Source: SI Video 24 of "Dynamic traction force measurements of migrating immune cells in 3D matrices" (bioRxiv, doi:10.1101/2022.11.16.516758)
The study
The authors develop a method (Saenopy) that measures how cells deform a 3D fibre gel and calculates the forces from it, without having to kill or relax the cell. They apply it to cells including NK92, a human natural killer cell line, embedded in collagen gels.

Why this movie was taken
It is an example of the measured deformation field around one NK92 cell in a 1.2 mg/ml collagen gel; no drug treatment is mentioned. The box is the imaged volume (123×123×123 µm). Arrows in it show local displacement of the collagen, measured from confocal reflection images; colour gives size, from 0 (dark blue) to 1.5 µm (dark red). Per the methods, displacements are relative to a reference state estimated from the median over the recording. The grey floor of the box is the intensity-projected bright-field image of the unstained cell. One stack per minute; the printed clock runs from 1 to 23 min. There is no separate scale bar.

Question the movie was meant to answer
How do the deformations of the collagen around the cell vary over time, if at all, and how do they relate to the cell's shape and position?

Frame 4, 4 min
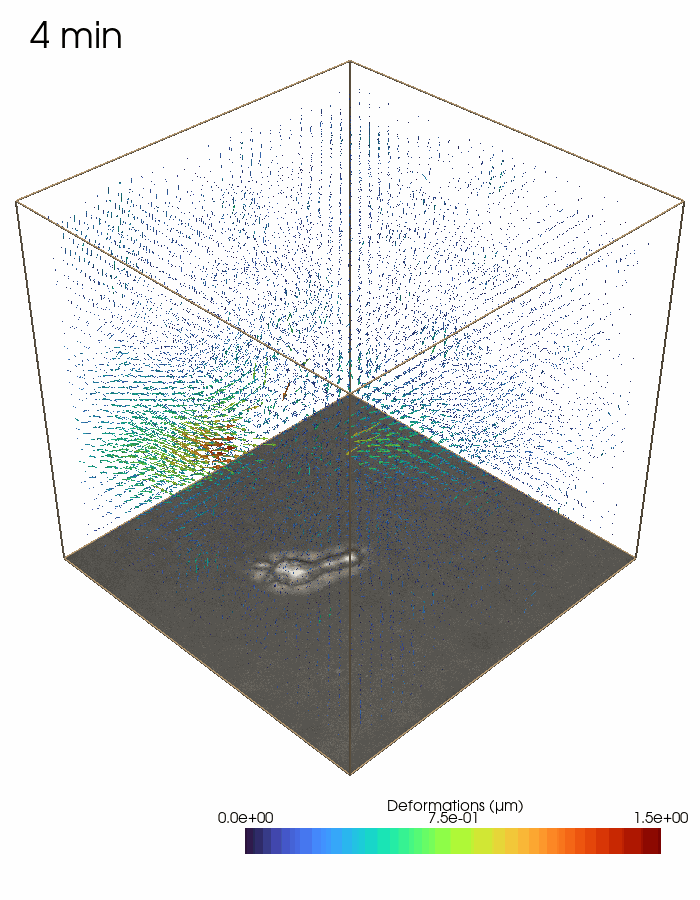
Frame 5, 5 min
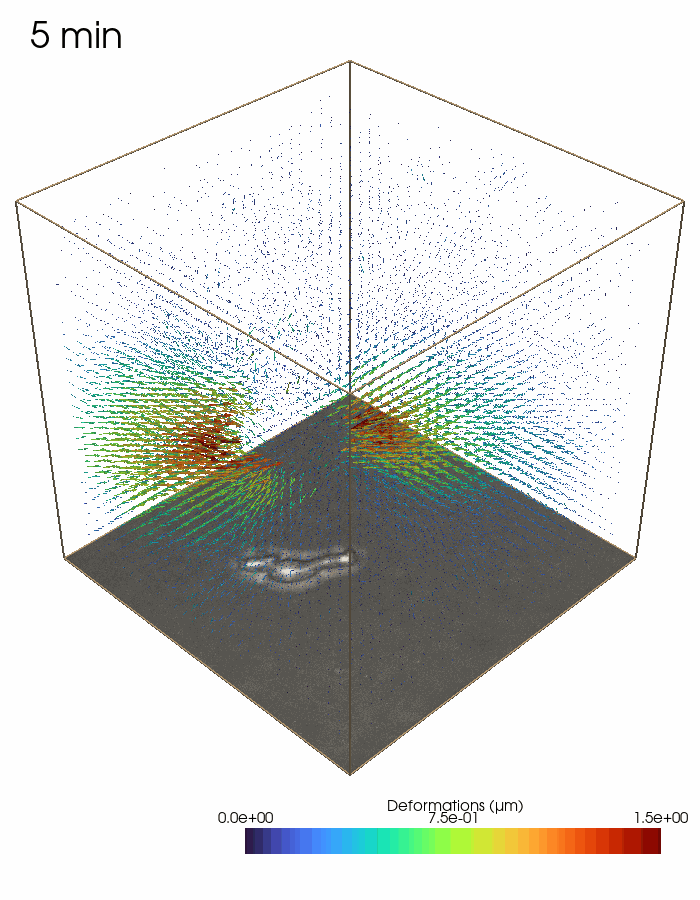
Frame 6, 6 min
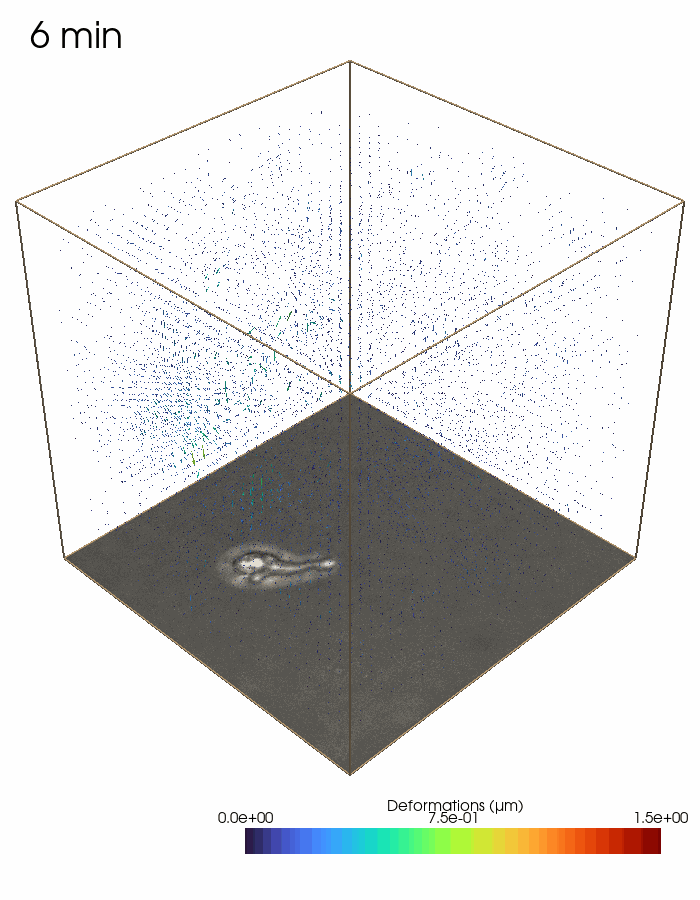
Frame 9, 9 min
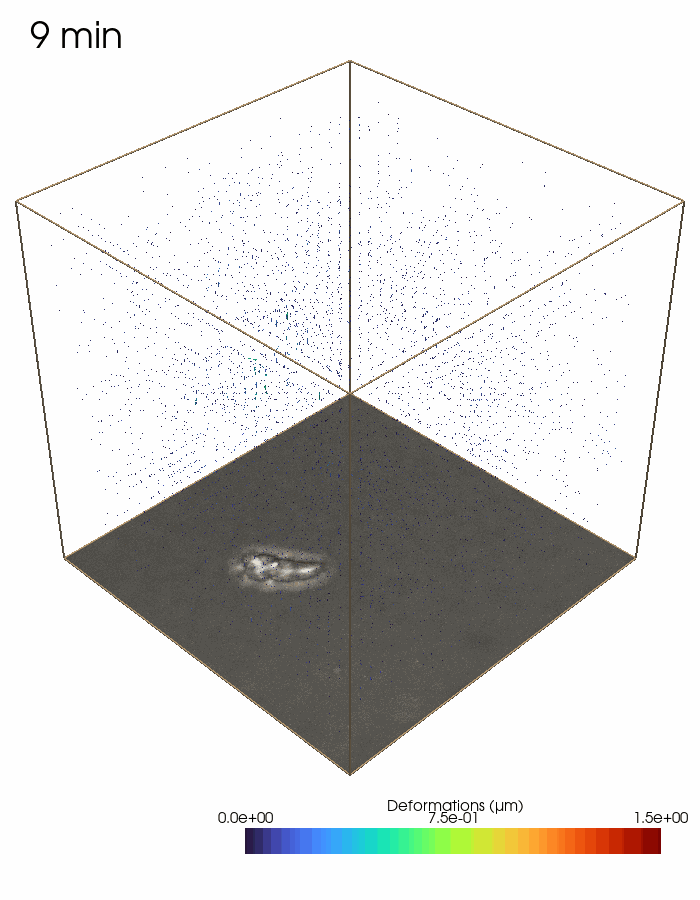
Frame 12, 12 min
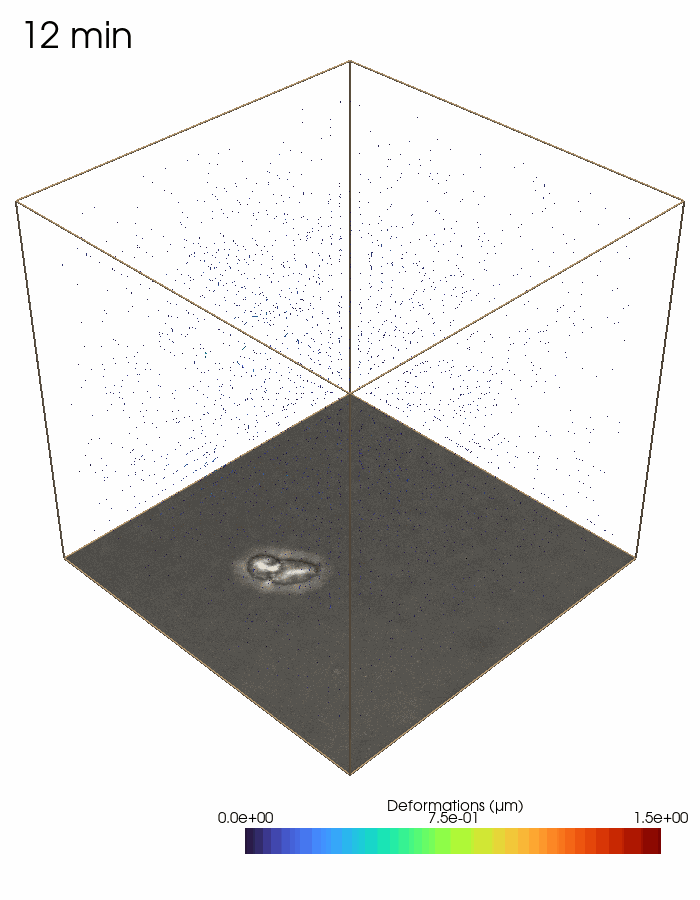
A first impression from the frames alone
Forward passage loads the gel strongly but passage back through the same place does not. Seen: a paired inward field up to the top of the scale comes just before the body moves about 10–12 µm forward. The return to within a few micrometres of the start shows no paired field, and neither does the early second lobe. Established: lymphocytes can squeeze through pores with weak adhesion and can grip when a bulky nucleus resists. Inference: traction may be recruited only for a first, resisting passage. The pore may have stayed widened afterwards, the nucleus may never have crossed and so needed no return, or retreat may use pressure-driven flow without grip. These explanations make different predictions.

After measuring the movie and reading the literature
Immune cell pulls forward, drifts back mostly unloaded
In one natural killer cell in collagen, one forward lunge drew the gel in by about 1.4 µm between the cell's two ends, while its slower, incomplete return began with a weak leftover pull and then continued with no clear pull, so the two movements are not like-for-like and the cause is untested.

What cannot be tested comes first. There is one cell, one return and one unfinished second lobe; neither nucleus nor pore is visible, and none of five other opened movies shows a clear reversal. Cause is therefore open.

A natural killer cell in collagen lunges forward, slides part of the way back, then puts out a second lobe. SI Video 20 shows the same cell from above with its raw collagen, which I tracked directly with the drawn arrows masked. At the peak the gel at the two ends of the cell had moved together by 1.38 µm, from about zero three minutes earlier. From frame 10 on no pull above about 0.2 µm was found, and none for the second lobe. Perpendicular and remote pairs stayed within roughly 0.2 µm.

Against a clean contrast, the return starts under leftover load. Frames 7 to 9 still show 0.13 to 0.28 µm at 25-32 µm from the cell, up to a fifth of the peak, while the cell makes its fastest backward step, and the paper's own curve gives about 30% of peak force at 6-7 min. Only the later part, about 7 µm, is without clear load.

Nor are the movements equivalent. The lunge covered about 15 µm in three minutes; the return about 11 µm in ten, stopping short. From frame 8 to 15 the cell straddled a shallow waist, then drained back. The closest comparison is the two lobes: each reached about 11 µm beyond the waist (frames 5 and 23), the first with 0.83 µm of inward movement, the second with none. But the first belonged to a long-tailed cell, and the second ends with the movie.

The reader's timing is doubtful. The raw collagen is most contracted in the stack where the body has already moved; SI Video 24 draws that field on the preceding frame. Load builds over two minutes and peaks during the lunge.

My preferred reading is one contractile phase in an elongated cell, decaying as it shortens, then slow recovery of a rounder cell. Grip and contractile state are inferred, and elongated frames 1-3 without load show that shape is not sufficient. A widened pore, an uncrossed nucleus or force for first entry only remain possible.

Fig. 2c already plots one force peak followed by movement at near-zero force; the text describes non-contractile migration and places the burst in a constriction. SI Fig. 7a was not opened. Stöberl and colleagues describe repeated two-way crossings by cancer cells with a reversible state. What is left is a single-cell lead about direction, of low interest.

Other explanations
1) Contractility recruited only for a first, resisting passage (reader's idea), about 10%. For: one second lobe of similar reach, unloaded (1 of 1). Against: that entry is unfinished and ends with the movie; nucleus and pore unseen.
2) Pore stayed widened, about 8%. For: broad later waist. Against: authors say NK cells do not permanently remodel the matrix; the waist recurs within about 1-2 µm in frames 12-13 and 23.
3) Nucleus never crossed, about 8%. No label; most projected cell area lay beyond the plane in frames 6-7, weakly against.
4) Median reference hides a sustained return force, under 5%. It could subtract a constant tone, but frames 1-3 and 10-23 agree within about 0.2 µm.
5) Return load below about 0.2 µm or shorter than the one-minute sampling: remains possible, about 9%; residual 0.1-0.28 µm in frames 7-9 fits it.
6) Display or drift artefact: rejected as source of the forward dipole by independent PIV with controls; it probably explains the 'before' timing.

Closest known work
Nearest paper opened besides the source: PMC11338266 (Stöberl 2024; passages): MDA-MB-231 cells cross a compliant hydrogel channel back and forth with wall and nuclear deformation measured. Same: one constriction, both directions. Differs: mesenchymal cells, engineered channel, complete crossings; the state after crossing is reported as identical to that before, giving no support to first-passage-only load.
PMC6627020 (Krause 2019; passages opened): HT1080 nuclei slow then accelerate out of pores by recoil. Differs: no gel traction or return comparison in the passages read.
PMC6474329 (dendritic cells need myosin II selectively in high confinement) and PMC6414652 (matrix stretch and recoil): openings seen in searches only.
Left as new: only that, in 1 cell, the later unloaded movement is partly backward and a second lobe is unloaded.

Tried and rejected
Arrow-colour counts as load: confounded by background growing in frames 18-23; replaced by directional PIV with controls. Segmentation on the warped floor: unstable; positions come from SI Video 20. Bright-field cross-correlation: too blunt to fix frame pairing. Masks for frames 7 and 20 in a check failed and were not used. Waist width as pore width: rejected, since it is a blurred cell outline, not collagen. My earlier claim that return load stays below a tenth of peak was dropped: it holds for frames 14-18 only, not for frames 7-9 or 12.

